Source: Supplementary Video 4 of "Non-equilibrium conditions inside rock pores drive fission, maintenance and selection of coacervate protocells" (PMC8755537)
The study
The authors build a laboratory model of a heated rock pore, a thin water-filled chamber (usually 250 µm thick) with one warm and one cold wall and trapped gas bubbles. They test how it affects coacervate droplets, membrane-free droplets formed by oppositely charged polymers and proposed as models of early cells. No living cells are involved.

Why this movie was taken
It belongs to the experiments on mixtures of a modified sugar (CM-Dex, negatively charged), a peptide (poly-L-lysine, positively charged) and a 51-nucleotide single-stranded RNA. It is a single merged two-colour fluorescence view at the air–water interface. Green is CM-Dex (0.1% FITC-labelled); red is RNA (ROX-labelled); overlap looks yellow. Poly-L-lysine is presumably present but not labelled here. Printed labels: CM-Dex 2 mM, RNA 1 µM. The text gives walls at 34 °C and 15 °C for this type of experiment, with the camera focused on the cold wall. The printed clock runs from 00:00 to 08:03, read as min:s (about 2 s per frame). Scale bar 100 µm.

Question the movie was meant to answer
How are CM-Dex and RNA distributed at the air–water interface and in the bulk liquid, and does this change over time in the temperature gradient?

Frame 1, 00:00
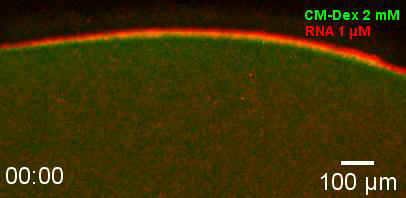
The system is a cell-free mixture of charged polymers beside a gas bubble, a model for how a heated rock pore might gather the ingredients of early compartments. CM-Dex and the 51-nucleotide RNA are both polyanions, so they can compete for the polycation poly-L-lysine, which is presumably present but unlabelled. When oppositely charged chains pair, they release counterions and can separate into a dense coacervate phase. In heated pores of this kind, water is known to evaporate near the warm wall and condense on the cold side; the resulting flow carries solutes to the contact line and strands them there, while convection and surface-tension flows stir the liquid. The movie tests whether this enriches the two polyanions at the interface, and whether equally.

At time zero, RNA is already strongly concentrated along the bubble edge, so accumulation probably began before recording. CM-Dex signal overlaps it on the liquid side, consistent with a shared polymer-rich layer; the RNA-only outer rim could be real layering or an offset between channels at the curved meniscus. Just beneath, the liquid is relatively richer in CM-Dex, perhaps because RNA has been drawn to the edge. The bulk holds both polymers diffusely, with only a few specks, possibly small coacervates or aggregates.

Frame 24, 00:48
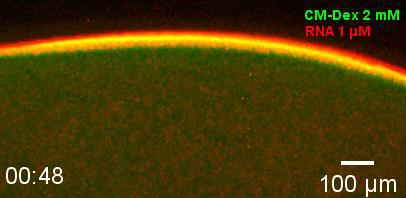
The bubble edge is gathering both polyanions, and CM-Dex is now catching up with RNA. Over 48 s the layer, RNA rim included, grows steadily into the liquid, from roughly 25 to 50 µm, and its signal shifts from RNA-dominated to strong in both, most intensely just inside the RNA-rich rim. RNA has reached the display ceiling across about half of the layer, whereas CM-Dex rarely does, so the merge exaggerates CM-Dex's relative gain; RNA is certainly still accumulating.

Evaporation-driven flow probably keeps delivering solute to the contact line. Free 51-mers could diffuse tens of micrometres in this time, so the layer's fairly sharp, slightly ragged inner edge suggests continued inflow, retention in a polymer-rich phase with poly-L-lysine, or both; discrete droplets are not resolved. The bulk hardly changes, as expected if a large reservoir feeds a thin layer. The relatively CM-Dex-rich fringe persists, so RNA may still be captured preferentially there.

The two clearest bulk specks have not moved, so they are probably stuck to a wall rather than freely suspended coacervates.

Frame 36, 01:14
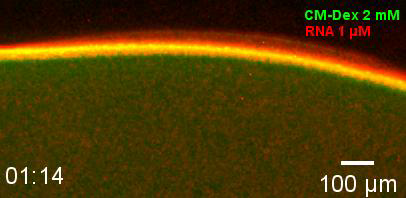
The bubble edge is now retreating into the liquid and carrying its polymer-rich layer with it. Over 26 s the layer's inner edge shifts steadily, by roughly 25 µm near the crest of the bubble and along the outer flank, and by only 15-18 µm on the opposite flank. The bulk specks stay fixed, so this is true movement, not field drift.

On the gas side a faint, RNA-dominated zone appears, reaching the old edge or slightly beyond it. The receding contact line has probably left a thin wet film or partly dried residue on the cold wall; condensed water could also spread the film outward. A speck exposed there stays put, consistent with wall attachment.

Evaporation probably removes liquid here, though local pressure or bubble-shape changes could also move the edge. The CM-Dex-rich fringe moves with the front, suggesting that flow and local RNA capture maintain it. Most of both polymers appears to travel with the interface, although the band shared by both has narrowed slightly, from about 35 to 30 µm, as the RNA-dominated zone opened behind it. The bulk stays nearly uniform.

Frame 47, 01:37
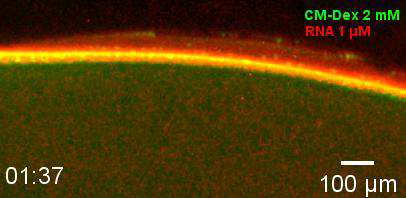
The bubble edge keeps retreating at roughly 1 µm/s near its crest, and the material left behind on the gas side is now reorganising. The RNA-dominated zone has widened to about 50 µm because its outer boundary stays nearly in place while the bright layer recedes. This suggests a thin film pinned at its outer edge, with the main meniscus draining away from it.

CM-Dex-rich streaks appear along that outer boundary within about 8 s, and some then shorten or gather into compact spots, one persisting in place. Such rearrangement favours a wet film over the dried residue I considered earlier. Evaporation at the film's edge could be concentrating polymer there, with surface tension drawing the rim into beads. The spots may be coacervate, perhaps with poly-L-lysine, but condensed water redissolving deposits could also produce them.

Both polymers still travel mainly with the moving layer. Its CM-Dex-rich fringe persists, and the bulk remains nearly uniform.

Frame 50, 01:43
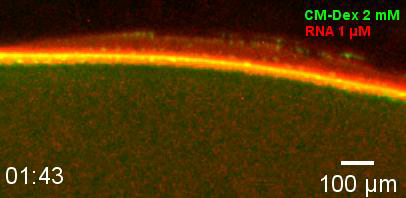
The film left by the retreating bubble edge is now breaking up along its outer margin, mainly over the sloping flank. Within the last few seconds, dark gaps open in its RNA signal and more small CM-Dex-rich spots appear among them, some inward of the old boundary. This looks like local dewetting: the thinning film probably ruptures or unpins, leaving concentrated polymer pinned to the wall while the remaining liquid draws back. So the outer edge stays fixed only in places. Whether the spots are liquid coacervate or drying residue is unresolved, and RNA loss from them cannot be inferred from the merge alone.

The main edge keeps receding at about 1 µm/s on the crest and nearly 2 µm/s on the outer flank, so the flank where the film is failing is also where the meniscus drains fastest; its shared band thins slightly. It reaches and hides a wall-fixed speck that lay just ahead in the liquid, again showing that the front moves through the solution. CM-Dex signal in the bulk steps down by about 6%, equally everywhere and without RNA, which points to a detection change rather than local chemistry. The CM-Dex-rich fringe persists.

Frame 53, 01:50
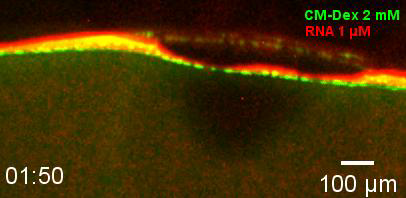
The bubble edge passes from steady retreat to a sudden reorganisation, probably because condensed water has merged with the liquid. First the film finishes dewetting: the gap spreads from the flank toward the crest within about 5 s, leaving pinned CM-Dex-rich spots. The main layer there widens, becomes lumpy with CM-Dex-rich patches and pushes 20-30 µm into the liquid, while the opposite flank's edge slips back about 5 µm. This suggests that the film's liquid drains into the layer and that coacervate or aggregate domains are forming.

Then, within about 2 s, a patch roughly 300-400 µm wide beneath the opened gap loses most of both signals. Its wall-fixed speck stays visible, arguing against lost focus or illumination. Nearly polymer-free condensate from the cold side best explains this, though a gas intrusion or upwelling from another depth is possible.

At the same moment the inner edge jumps toward the gas along its whole length, by 25-40 µm and most at the crest. Beside the patch the layer shrinks to a row of CM-Dex-rich beads with patchy RNA outside. The beads may be surviving coacervate; the overlap no longer looks like one uniform shared phase.

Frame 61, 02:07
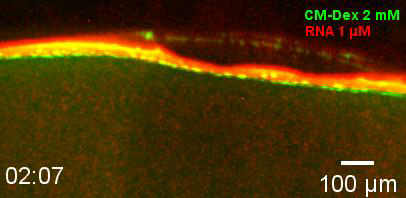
The diluted patch is being mixed back into the bulk while the contact line rebuilds its polymer layer. The patch spreads sideways and half-fades within about 8-10 s, but at 17 s its centre still lacks about a quarter of its CM-Dex signal and some 15-20% of its RNA. Chains of this size should need about half a minute or more to diffuse across 100-200 µm, so convection or surface-tension flow probably helps. The dim region also ends at a fairly sharp front beneath the crest, beside a slightly CM-Dex-richer stripe, as if a flow boundary separates the two sides. Spreading with residual dilution favours condensed water over a gas intrusion.

The edge resumes its retreat, at about 1 µm/s on the crest and more slowly beside the diluted liquid. The CM-Dex-rich beads ride with it and keep their order without visibly dissolving, as expected for a dense phase held at the interface, though gel or aggregate remains possible. Outside them RNA signal thickens first, then overlap with CM-Dex grows, thickening the thinnest stretches from roughly 10 to 25 µm. This repeats the early sequence, suggesting that renewed evaporation-driven delivery rebuilds the layer. The deposits on the gas side stay pinned.

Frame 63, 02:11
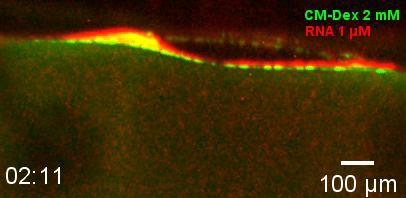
The contact line undergoes a second rewetting, probably because condensed water has joined the liquid again. Within the first 2 s the whole edge jumps toward the gas, by 11-18 µm at the crest and opposite flank and by up to about 40 µm on the outer flank, whose shared layer thins as the liquid at its far end dims in both polymers. By 4 s the outer flank has moved back 45-65 µm, ending the slow retreat. The opposite flank then loses nearly all its layer as a second dim patch appears in the bulk beyond it. Two water inputs, at opposite ends of the visible edge, best fit this order; one larger merger reaching both flanks, or a bubble pressure or shape change, could also contribute.

The outer flank's interior overlap disappears first, leaving CM-Dex-rich beads beneath a thin RNA rim, as at the first rewetting. The beads keep their sequence, which suggests weakly held polymer that redisperses and bead material that resists brief dilution. Hazier CM-Dex signal in the liquid beside both stripped ends is consistent with release. Only the crest keeps a thick shared layer, and the advancing edge there reaches a pinned deposit. Repeated retreat and rewetting now looks like a wet-dry cycle.

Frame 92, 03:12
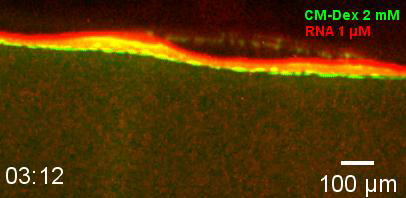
The contact line rebuilds its polymer layer after the second rewetting, this time with its gas-side edge almost still. The diluted patch is about half-faded by 10-11 s and still some 10% dim a minute later, so a broad weak dilution lingers. A CM-Dex-richer stripe, up to about 15% above the liquid beside it, runs from beneath the crest into the bulk throughout; it may mark polymer-rich liquid leaving the crest or a boundary between flow cells, so convection probably contributes to the mixing.

RNA reclaims the stripped flank as a thin rim within about 20 s. The layer roughly doubles on the opposite flank, from about 25 to 50 µm over the minute, close to its rate at the start. Its outer edge shifts by only about 10 µm or less, so accumulation does not require a retreating front to sweep polymer up. Evaporation may now be balanced by condensation or liquid inflow while still drawing solute to the edge.

The CM-Dex-rich beads stay on the liquid side and are displaced inward as RNA-rich mixed material builds behind them. They join into a nearly continuous, uneven border, through coalescence or new CM-Dex filling the gaps. The crest's overlap meanwhile merges into the thickening flanks. CM-Dex haze beneath the stripped ends fades, consistent with mixing or recapture, while the gas-side deposits stay pinned.

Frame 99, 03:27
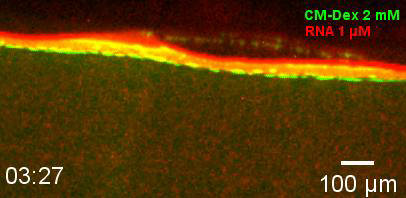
The rebuilt layer keeps growing inward from a nearly fixed contact line. Over 15 s its inner edge advances about 10 µm into the liquid at the crest and on the outer flank, while the gas-side edge recedes only a few micrometres in most places. At the crest the shared CM-Dex/RNA band barely thickens. It shifts inward almost as a unit, its lumps and border beads keeping their order, and the RNA-dominated zone outside it widens, most clearly on the shoulder. RNA-rich material may be accumulating there, or the meniscus may be starting to drain inward and leave a wet film, as it did before the first dewetting.

Renewed net evaporation would explain both the growth and this slow drainage. A pinned CM-Dex-rich deposit emerges more clearly from the shoulder's edge, so contact with the rewetted rim did not fully dissolve it. The layer's persistent lumps suggest a viscous or gel-like phase, although 15 s is too short to exclude slowly fusing coacervate. The bulk shows no clear change.

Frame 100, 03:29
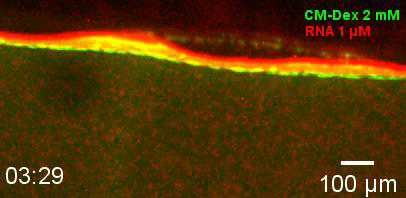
The contact line abruptly reverses its slow inward growth, probably because a smaller volume of condensed water has joined the liquid. Within 2 s the layer's inner edge moves back toward the gas by about 6-11 µm along its whole visible length, cancelling most of the previous 15 s of advance. At the same time a diffuse patch about 150-200 µm wide loses roughly a third of both signals in the liquid beneath the side of the crest that faces away from the pinned deposits. The loss is partial and centred some 90 µm from the edge, so the water may already be mixing or lie at another depth. A local flow or bubble-pressure change could also contribute.

Unlike the earlier rewettings, this one leaves the shared layer intact. Its lumps and CM-Dex-rich border shift with little rearrangement, which supports a cohesive phase. The gas-side edge moves less, so the RNA-dominated zone narrows at the crest. The rim obscures the shoulder deposit again, consistent with partial refilling of the film, while the other deposits stay pinned.

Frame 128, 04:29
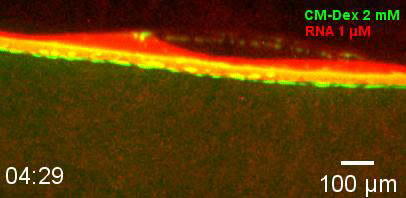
The contact line has resumed the inward growth that the brief rewetting interrupted, steadily for most of a minute. In the diluted patch RNA is back within about 11 s and CM-Dex within about 20 s, while the patch widens by some 40 µm in 4 s, faster than chain diffusion should allow, so convection probably mixed it away. The layer's inner edge then advances roughly 25-35 µm into the liquid, about half the speed of the early retreat, while most of the gas-side edge stays nearly pinned. At the crest the shared CM-Dex/RNA band moves inward with little thickening and its bulge straightens, leaving an RNA-dominated zone that widens from about 20-35 to 45-65 µm. This favours meniscus drainage from a pinned film there, while thickening of the shared band on the flanks indicates continued accumulation. RNA-rich complexes may stay in the film while CM-Dex follows the meniscus, though saturated RNA signal could exaggerate the contrast.

The shoulder deposit re-emerges, brightens and gains a neighbouring CM-Dex-rich spot, as if the film's edge were again drying and concentrating polymer. The film has not ruptured. The CM-Dex-rich border segments keep their sequence without rounding up. Coacervates in a companion fusion movie of this study also stay lens-shaped at such a margin although they fuse, so the shape alone does not show a gel.

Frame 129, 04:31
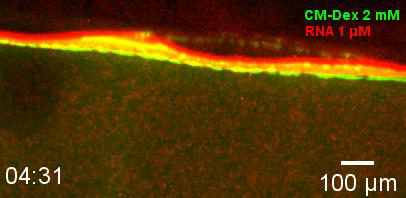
The contact line is abruptly rewetted again, erasing most of the last minute's slow retreat within 2 s. The layer's inner edge jumps about 20-30 µm toward the gas along its whole visible length, while most of the gas-side edge stays nearly pinned. The liquid beneath the flank away from the pinned deposits dims in both polymers, CM-Dex by about half and RNA by about a third, so condensed water has probably joined there, although a bubble-pressure change could also push the meniscus.

At the crest, CM-Dex overlap spreads back into the RNA-dominated zone, shrinking it from roughly 45-65 to 20-35 µm. Such rapid refilling supports a thin wet film that the meniscus had drained from, rather than dried RNA. On the flank beside the diluted liquid, the shared band instead thins to an RNA rim with CM-Dex-rich border lumps, suggesting that dilution removes or displaces the weakly held mixture first. The lumpy border survives elsewhere, as expected for a cohesive phase. The shoulder deposit dims, probably partly re-immersed; the other deposits stay pinned.

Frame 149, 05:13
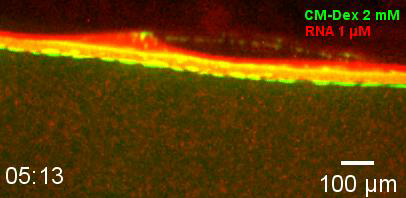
The contact line repeats its recovery: solvent loss probably resumes and the polymer layer rebuilds from a nearly pinned outer edge. The diluted patch is half-faded by about 12 s. RNA is back by about 20 s, whereas CM-Dex there is still some 10% low at 30-40 s. Convection probably stirs the liquid, but smaller, more mobile RNA may also return faster by diffusion or from the layer. Over 42 s the inner edge advances about 15-25 µm into the liquid, near the pace before the rewetting, while only the outer flank's gas-side edge recedes noticeably.

The stripped flank regains a continuous CM-Dex/RNA band, reaching about 60-70 µm including the rim, so brief dilution did not prevent renewed accumulation. Its CM-Dex-rich lumps keep their order as elongated bodies and thin CM-Dex-rich segments line their liquid side, perhaps newly captured material. Their lasting identity suggests slow fusion; their elongated shape could simply reflect spreading along the margin.

Toward the shoulder, the RNA-dominated zone widens again, from roughly 25-35 to 55 µm, and the pinned deposit brightens and resolves into several CM-Dex-rich spots. This recurrence supports meniscus drainage and film thinning around a lasting deposit; the film has not ruptured. Beyond the deposits, a diffuse RNA-only haze strengthens on the gas side, perhaps RNA-rich film on a wall.

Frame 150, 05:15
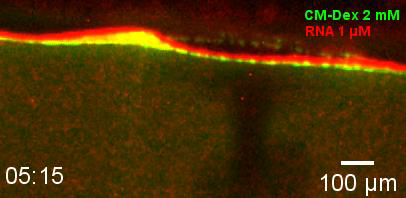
The contact line is rewetted again, this time strongly: within 2 s its inner edge jumps roughly 30-60 µm toward the gas, more than erasing the preceding advance. A column about 100 µm wide, dim in both polymers, now runs from near the outer flank deep into the bulk. Wall-fixed specks stay visible within it, one of them newly uncovered by the layer, so condensed water has probably entered as a jet-like plume, although its direction is unresolved.

Along the outer flank, the shared band collapses to an RNA rim bordered by separated CM-Dex-rich beads, the third such stripping there. The mixed material again looks easily displaced or redispersed. This time the border breaks up into shorter beads whose positions no longer match those before, so its cohesion is limited and earlier bodies were fragmented, displaced or replaced. At the shoulder, strong CM-Dex/RNA overlap instead refills the RNA-dominated film and hides its deposit, perhaps as inflow pushes concentrated material there. The gas-side edge advances about 15-20 µm at the shoulder but only slightly elsewhere, and the exposed deposits stay pinned.

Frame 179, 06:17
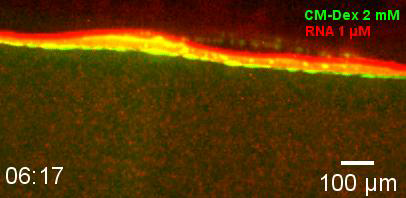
The contact line recovers from the plume-like dilution and rebuilds its polymer layer. Within 6-8 s the dim column withdraws from the far bulk and widens beneath the outer flank, its centre moving about 80 µm closer to the edge, as though flow near the cold wall carries the dilute water toward the contact line. The resulting broad patch is half-faded by about 20 s, yet CM-Dex is still some 15-20% low after a minute. This is slower than after smaller inputs, consistent with more water to mix, and sideways spreading this fast implicates convection.

On the stripped outer flank, RNA and CM-Dex together thicken the layer from about 25-40 to 50-60 µm, its inner edge advancing at about 0.3 µm/s while the gas-side edge shifts slightly and then stays nearly pinned. Renewed evaporation-driven delivery is the likely cause. At 06:15 the inner edge slips back 3-7 µm everywhere within one frame, a minor setback without visible dilution in view; distant condensate or a bubble-pressure change could cause it. Several CM-Dex-rich beads now sit inside the band, with a newer CM-Dex-rich border ahead of them.

The shoulder's edge creeps another 10-30 µm toward the gas in the first 10 s, reaching the nearest deposits. Its concentrated overlap then spreads and becomes lumpy, and CM-Dex-rich spots reappear near the pinned deposit's position. Deposits elsewhere stay put, and the film has not ruptured.

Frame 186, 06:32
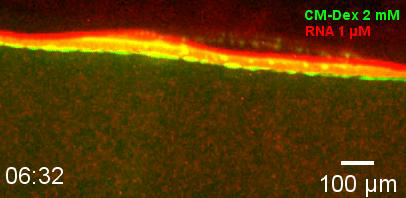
The contact line keeps building its polymer layer, with no new rewetting. Over 15 s the inner edge advances steadily by about 5-10 µm along the whole visible length while the gas-side edge stays nearly pinned, so the band of CM-Dex and RNA thickens. This slightly outpaces the preceding minute, as expected if evaporation-driven delivery now exceeds any condensate input.

At the shoulder, the lumpy, concentrated overlap that followed the plume becomes smoother and shifts toward the liquid, leaving a wider, faintly spotted RNA-rich rim. Meniscus drainage from a pinned film, as before, probably contributes. The smoothing also suggests that some of this material can flow or remix, so the whole layer cannot be a rigid gel. On the outer flank, however, embedded CM-Dex-rich beads and elongated border bodies persist in order, arguing for a more viscous or gel-like fraction.

The exposed deposits stay pinned. The CM-Dex-rich fringe persists ahead of the edge, and the bulk shows no change clearly beyond its fluctuations.

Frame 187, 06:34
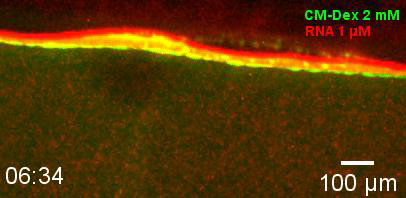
The contact line is rewetted again, mildly, ending the regrowth of the last quarter-minute. Within 2 s the layer's inner edge moves back toward the gas by about 8-18 µm, most around the crest and shoulder, while the gas-side edge shifts only a few micrometres, rather more at the shoulder. Beneath the crest, a diffuse patch about 200 µm wide loses roughly a third of both signals, so condensed water has probably joined there. Its soft outline and incomplete loss suggest a small or already mixing input, much like the one at 03:29; a local flow or pressure change remains possible.

At the shoulder, CM-Dex/RNA overlap spreads into the RNA-rich rim, narrowing it and veiling its faint spots, as expected if a wet film refills. Nothing is stripped: CM-Dex-rich border segments and internal lumps move as a set, so the cohesive layer survives small inputs, unlike the larger ones. Exposed deposits stay pinned.

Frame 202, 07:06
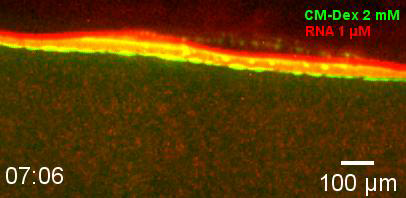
The contact line has recovered from the mild rewetting and is gathering polymer again. In the diluted patch RNA is mostly restored within 6-8 s, while CM-Dex takes about 10 s to regain half its loss and some 25 s to return almost fully. The patch widens by about 45 µm in its first 4 s, faster than chain diffusion should allow, so convection probably mixed a small water input; RNA's quicker return could reflect its mobility or supply from the layer. Over 32 s the layer's inner edge advances about 10-20 µm into the liquid along its whole visible length, most near the crest, while the gas-side edge stays nearly pinned. On the outer flank the band thickens to roughly 60-70 µm, consistent with renewed evaporation-driven delivery.

At the shoulder, the CM-Dex/RNA overlap withdraws toward the liquid and smooths, and the RNA-dominated rim widens to about 30 µm with its faint spots reappearing. This again favours meniscus drainage from a wet film, which has not ruptured. Near the crest, CM-Dex signal is strongest along both margins of the shared band, so the layer is not uniform inside. Embedded beads keep their order, supporting a slowly relaxing fraction, and the exposed deposits stay pinned.

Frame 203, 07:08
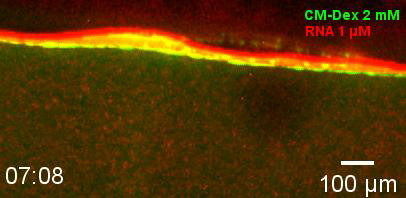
The contact line is rewetted again, stopping the brief regrowth. Within 2 s the layer's inner edge moves toward the gas by about 10-20 µm along its whole visible length, most around the crest and shoulder, while the gas-side edge shifts only a few micrometres. A diffuse patch about 150-200 µm wide dims in both polymers beneath the outer flank, centred roughly 130 µm from the edge. Wall-fixed specks remain visible around it, so condensed water has probably joined the liquid. A local flow or pressure change remains possible.

On that flank, the CM-Dex-rich border moves outward more than the embedded beads, so the softer CM-Dex/RNA mixture between them thins. It is probably squeezed, displaced or partly redispersed, although a tilted meniscus could look similar. Border lumps and beads keep their order, so the cohesive fraction survives.

At the shoulder, overlap refills the RNA-dominated rim and veils its spots, again fitting a wet film. The exposed deposits stay pinned.

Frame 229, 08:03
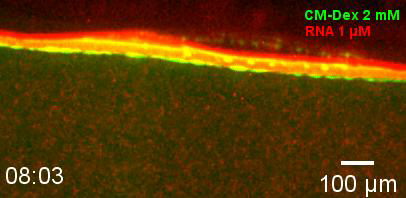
The contact line recovers once more and gathers polymer until the recording ends, apart from one minor setback. In the diluted patch CM-Dex is half-restored by 8 s and about 90% by 20 s, RNA somewhat sooner, again with spreading fast enough to implicate convection. At 07:31 the layer's inner edge slips back 3-7 µm along its whole visible length within one frame, as liquid at the far end of the outer flank dims in both polymers; a small condensate input just beyond view is the likely cause. Growth then resumes, for a net advance of about 15-22 µm over 55 s, while the gas-side edge stays nearly pinned except around the crest and shoulder. The outer-flank band thickens from roughly 45-55 to 65-70 µm, consistent with renewed evaporation-driven delivery.

The interior overlap near the crest becomes more RNA-weighted and smoother, so RNA may be entering or CM-Dex spreading out; the merge cannot separate these. Embedded beads and border segments keep their order, supporting a slowly relaxing fraction within softer material. The shoulder rim widens and its spots re-emerge, as expected from a draining film.

Overall, both polyanions remain enriched at the interface but unevenly arranged, through repeated, probably condensate-driven dilution. The bulk remixes to a dilute, nearly uniform state without resolved coacervates. On the gas side a diffuse RNA-only haze remains well above its starting level, perhaps RNA spread in a wall film.

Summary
This cell-free system concentrates two polyanions, CM-Dex and RNA, at a bubble's contact line. In heated pores, evaporation is known to drive solute toward this line, while condensation returns water; poly-L-lysine, presumably present, could bind both polymers into a dense phase. RNA was already enriched at 00:00, and the layer grew from roughly 25 to 50 µm by 00:48. The edge then retreated at about 1 µm/s, faster on the outer flank, leaving an RNA-dominated film that ruptured around 01:43–01:50 into pinned CM-Dex-rich deposits. At 01:50 the liquid beneath the gap suddenly lost most of both signals and the layer was partly stripped, probably by merging condensate. Similar inputs followed at about 02:09–02:11, 03:29, 04:31, 05:15, 06:34 and 07:08, with minor setbacks of the edge at 06:15 and 07:31. Large ones stripped soft mixed material down to CM-Dex-rich beads; small ones only displaced the layer. Diluted patches half-faded in roughly 5–20 s, RNA usually sooner than CM-Dex, but weak CM-Dex dilution could linger for a minute. They spread faster than chain diffusion should allow, implicating convection. The layer then rebuilt from a nearly pinned edge, reaching about 65–70 µm on one flank by 08:03.

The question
The movie answers this clearly for location and change, but only partly for amount and cause. Both polymers are enriched at the interface and dilute in the bulk throughout. Their arrangement is uneven: RNA dominates the gas-side rim, both overlap inside, and, once beads form, CM-Dex-rich bodies line the liquid side (01:50, 03:29, 06:17, 08:03). Distribution changes repeatedly: 01:50 shows stripping and bulk dilution, while 06:17 and 08:03 show recovery. The bulk ends nearly uniform, without resolved coacervates; its late grain barely repeats between frames, so it is mostly noise. RNA is at the display ceiling over about half of the rebuilt layer and CM-Dex rarely is, so ratios and RNA totals cannot be read from the merge. Without a uniform-temperature control, the movie cannot prove that the gradient causes this.

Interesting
1. CM-Dex-rich beads outlast the mixture around them and keep their sequence through the stripping at 02:11 and all smaller rewettings, but the plume at 05:15 replaces the old pattern with shorter beads. They could be coacervate or a gel. Similar bodies in a companion movie of this study fuse within about 10 s of touching yet stay lens-shaped, so elongated shape does not favour gel. Nearly salt-free condensate might even slow fusion, as distilled water does by crosslinking the surface of other coacervates (PMC11338219); that is a guess here. Photobleaching recovery, labelled poly-L-lysine and added salt would test it.

2. RNA forms an outer rim, returns first after the early strippings (by 02:07 and 03:12) and usually refills diluted liquid sooner than CM-Dex. RNA may simply be more mobile: short RNA exchanges between ATP/poly-L-lysine coacervate and the surrounding liquid within seconds (PMC4141154). It could also bind poly-L-lysine preferentially at the edge. Confidence is moderate to low, because optics and saturation could contribute. Swapping dyes, varying RNA length, omitting poly-L-lysine and unsaturated confocal stacks would help.

3. The gas side keeps a record. The ruptured film leaves CM-Dex-rich deposits, most of them pinned for over six minutes (01:50 to 08:03), and a diffuse RNA-only haze around them grows roughly two- to fourfold. It does not fall when the bright layer shrinks at 05:15, so it is not just glare; an RNA-bearing wall film or out-of-focus material is possible. Such residues could preserve local composition through wet-dry cycles, a primitive kind of compartment memory. Pinning is very likely; such a role is speculative. Recovering or deliberately rewetting deposits, and measuring RNA content and exchange, would test it.

